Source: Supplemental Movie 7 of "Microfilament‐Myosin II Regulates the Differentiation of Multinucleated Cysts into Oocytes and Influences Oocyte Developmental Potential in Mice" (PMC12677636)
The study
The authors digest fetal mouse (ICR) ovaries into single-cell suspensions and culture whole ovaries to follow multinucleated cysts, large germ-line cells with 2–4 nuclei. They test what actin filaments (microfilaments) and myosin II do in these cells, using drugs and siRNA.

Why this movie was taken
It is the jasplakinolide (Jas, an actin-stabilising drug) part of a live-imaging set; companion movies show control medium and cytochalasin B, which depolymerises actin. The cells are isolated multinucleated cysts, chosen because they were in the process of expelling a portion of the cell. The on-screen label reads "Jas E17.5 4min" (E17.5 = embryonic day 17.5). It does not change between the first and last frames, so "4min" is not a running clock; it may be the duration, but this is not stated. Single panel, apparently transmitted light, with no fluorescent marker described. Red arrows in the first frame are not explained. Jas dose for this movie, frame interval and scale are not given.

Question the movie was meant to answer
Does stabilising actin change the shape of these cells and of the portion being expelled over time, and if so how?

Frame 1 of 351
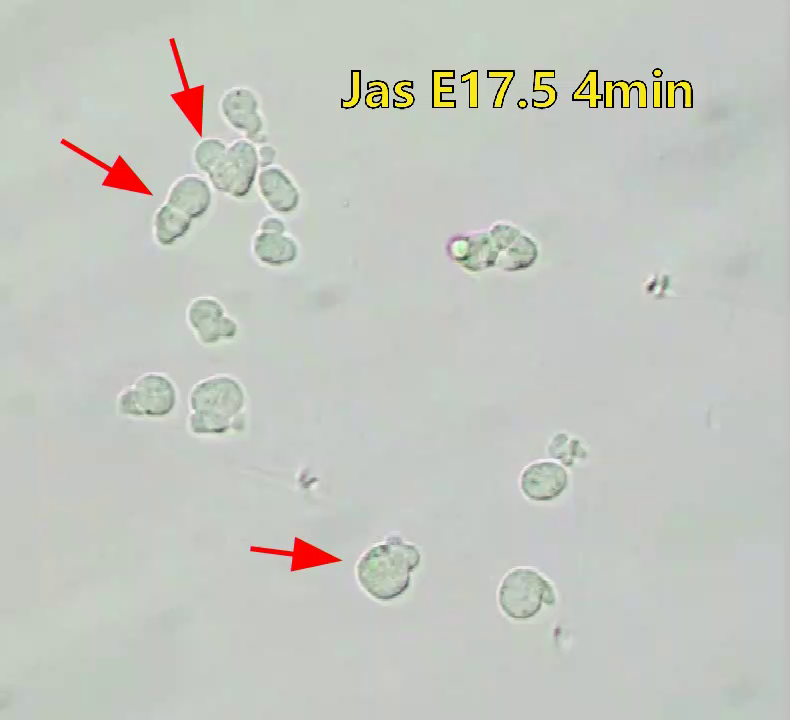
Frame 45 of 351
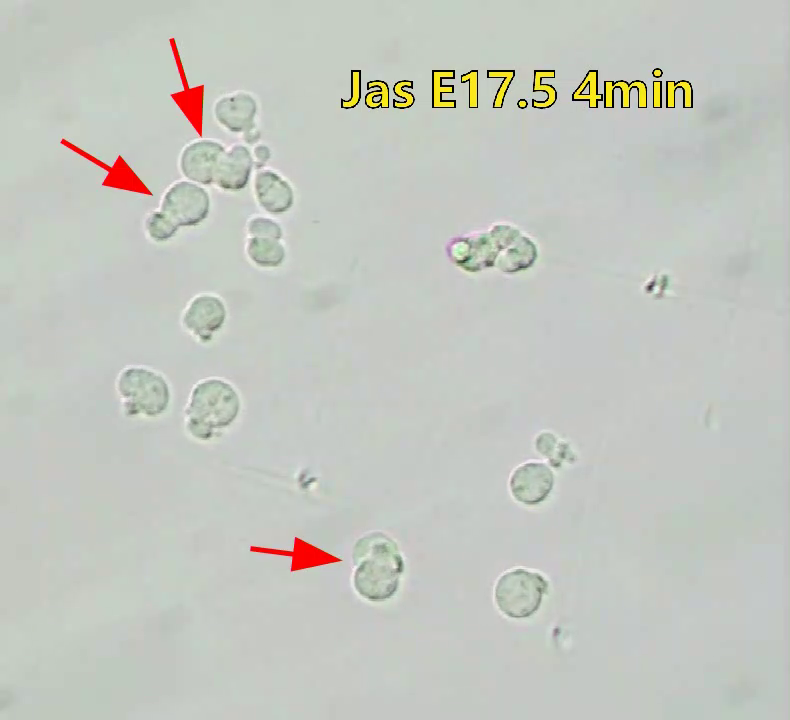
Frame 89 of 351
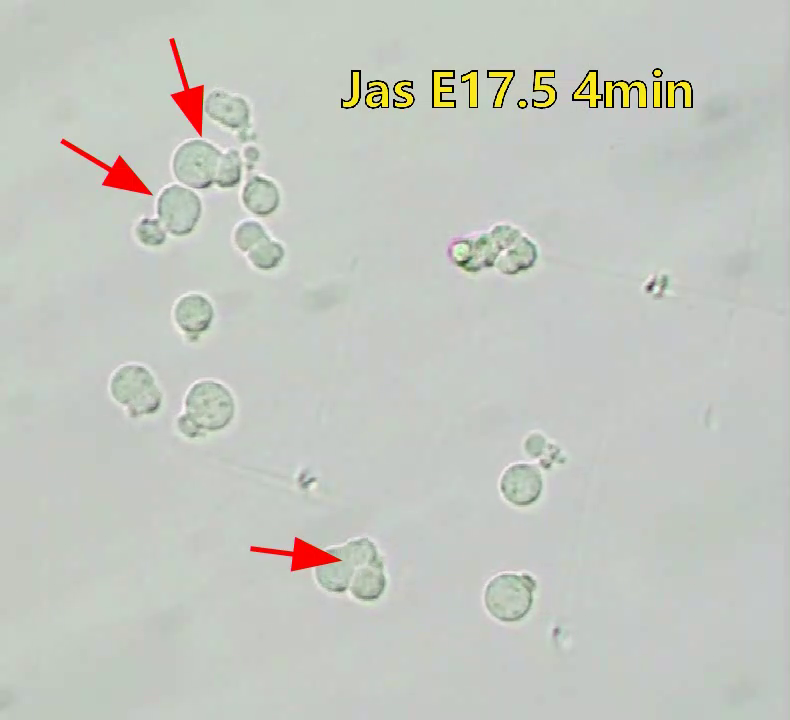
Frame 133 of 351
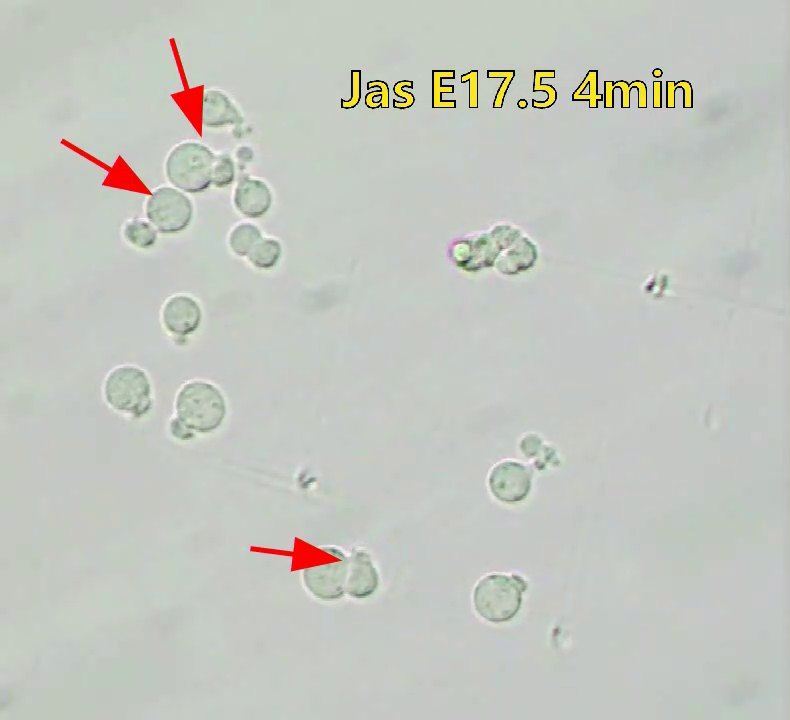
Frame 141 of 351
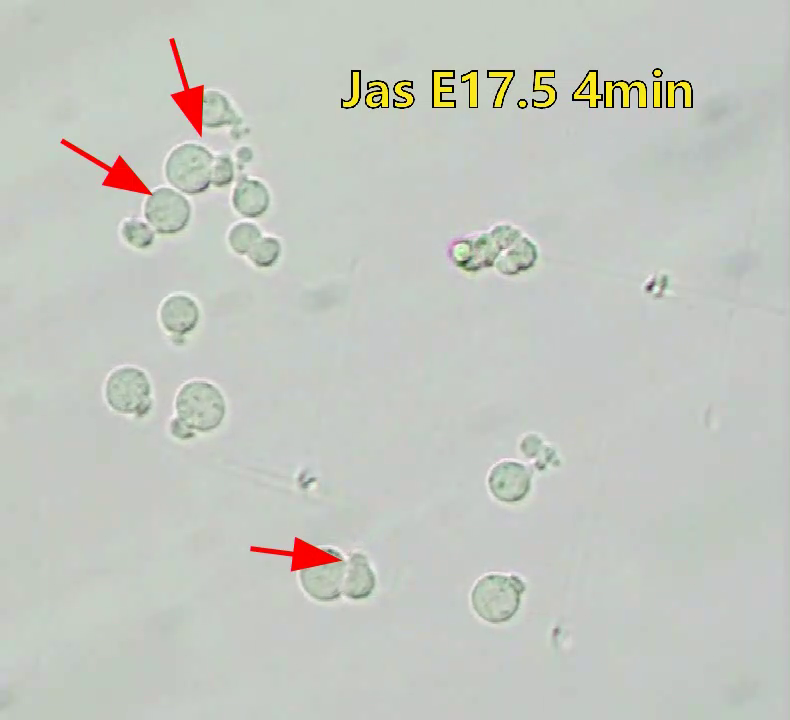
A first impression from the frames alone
The smaller lobe or a new outgrowth becomes the main body, so body and expelled portion swap roles. In the uppermost arrowed cyst the smooth small lobe grows into a large sphere, while its larger rough partner shrinks to a dense half-disc. In the third arrowed cyst a pale outgrowth ends as the largest lobe. In the two-lobed cyst the bud fills past equality instead of stopping or emptying. A small lobe filling from a larger one runs against equal surface tension (established physics), so the rough donor was probably under higher cortical tension (inference). This suggests the expelled portion is not fixed in advance, or that stabilised actin reverses the direction. The background describes only a portion being expelled.

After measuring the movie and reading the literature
Small lobe becomes the main cell body
In 4 of about 11 drug-treated mouse germ-cell cysts, and in at least 2 untreated control cysts, a small smooth lobe filled until it was larger than its rough partner, so this size exchange is not created by the actin-stabilising drug, although it may be commoner or faster with it.

What is missing comes first. No movie here shows nuclei, membrane tension, true volume or a stated frame interval, so the cause and the identity of the future oocyte are untested.

What is seen: at E17.5 these cysts are two-lobed cells, often one smooth lobe and one rough. The reader claimed that under jasplakinolide the small lobe fills until it becomes the main body. That happens in 4 of about 11 cysts in the field. The uppermost arrowed cyst goes from 0.31 to 4.15 times its partner's area. The two-lobed cyst passes from 0.27 to 1.24. A further cyst grows a bulge and empties into it, 0.18 to 9.63. The third arrowed cyst is judged by its end state, because it tumbles behind the drawn arrow. A 2D volume proxy is roughly steady in the first three, favouring transfer over swelling. The other Jas cysts show no clear swap.

The key test was the control. From first to last frame it looks still, but it has a hard cut at 181/182 and its halves seem joined in the wrong order. Inside one continuous clip, a control cyst goes from 0.34 to 1.82. Another goes 0.25 to 0.94 in one clip and 1.21 to 4.23 in the other. Two more climb from about 0.11 to 0.9 without crossing, and their volume proxy falls by 26-33%, partly from mask gaps. These four were chosen because they changed; about 16 cysts in the upper control field show no clear swap. In cytochalasin, lobes merge by eye.

So size exchange occurs without drug, and 'stabilised actin reverses the direction' is not supported. But the refuter asked for the same frequency, and that is not shown: Jas may make the exchange commoner. Two Jas cysts are faster than the control cyst, one is not, so the paper's 'accelerated expulsion dynamics' is only partly matched.

My reading, about 60%: contents are squeezed through a neck from a rough donor into a smooth lobe, leaving the donor as a small dense piece. Blebbing of trypsin-isolated cells would look the same.

The source passages and Figures 2, 3 and 6 do not report the exchange; Figure S4 was unavailable. The nearest opened paper describes mouse nurse cells shrinking into remnants over days. A 2026 study of blebbing mouse germ cells was not opened and may be closer. What is left as new is narrow: starting size does not tell which lobe ends as the smaller piece. A nuclear dye in control medium would decide which lobe matters.

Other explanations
(1) Jas reverses the direction of expulsion. For: 4 of about 11 Jas cysts swap, while no clear swap is seen in about 16 control cysts of the upper field, so frequency may be raised. Against: control G and H swap without drug. About 15%.
(2) Blebbing of trypsin-isolated cells, with a stable large bleb taking over the cell, unrelated to oocyte formation. For: trypsin and pipetting in Methods, present in control; zebrafish germ-cell blebs fill with cytoplasm at constant cell volume (abstract). Against: necks and dense pieces resemble the paper's fixed cysts, though those are also dissociated. About 35%; this overlaps the best explanation, because the mechanics would be the same and only the biological meaning differs.
(3) Tilt or rolling. For: C tumbles with lobes overlapping at f60-80; proxy falls in E and F. Against: B and D fill with continuous outlines. About 5% for A, B, D; 20% for C.
(4) Water uptake by one lobe. Against: donor shrinks in A, B, D, G, H. About 5%.
(5) Splice artefact. Excluded for Jas. The control movie has a hard cut at 181/182 and seems assembled out of order: frame 1 resembles 351 more than 182, and drift is monotonic only as 182-351 then 1-181. G's swap lies within one clip and does not need the reordering; H's low-to-high course across clips, and E and F's, do.

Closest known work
Nearest opened: PMC9708067 (passages): mouse nurse cells transfer cytoplasm, shrink to small remnants and die. Same: donor shrinks, recipient stays. Different: bridged cells in tissue, about two days; here isolated two-lobed cysts within one short movie, passing from minority to majority. PMC12677636 (source, passages opened): expulsion and Jas acceleration, no size exchange. Abstract only, not opened: PMC6391022 (germ-cell blebs inflate by cytoplasm inflow at constant volume), PMC8253594 (large leader bleb driven by cortical actin flow), PMC8249907 (Tex14 and cyst connectivity). Not opened and possibly closest: PMC13226715 (EMBO J 2026, 'Dynamic blebbing and absence of organelle transfer during mouse oocyte formation'), which supports the bleb rival. Left as new: only the size exchange within isolated cysts, including undrugged ones.

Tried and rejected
Watershed splitting gave wrong boundaries for A at f60-90 and D at all frames; replaced by a minimum-width neck cut, whose A f16 value is discarded (false 4 px neck). Thresholds 3 and 8 gave discordant values for A, for B at f30-50, and for F and G at some frames. C not measurable before f142. First-versus-last-frame comparison of the control looks static and hides the change. Not done: cell-by-cell scoring of the whole control, lobe measurement in CB, 3D volume.

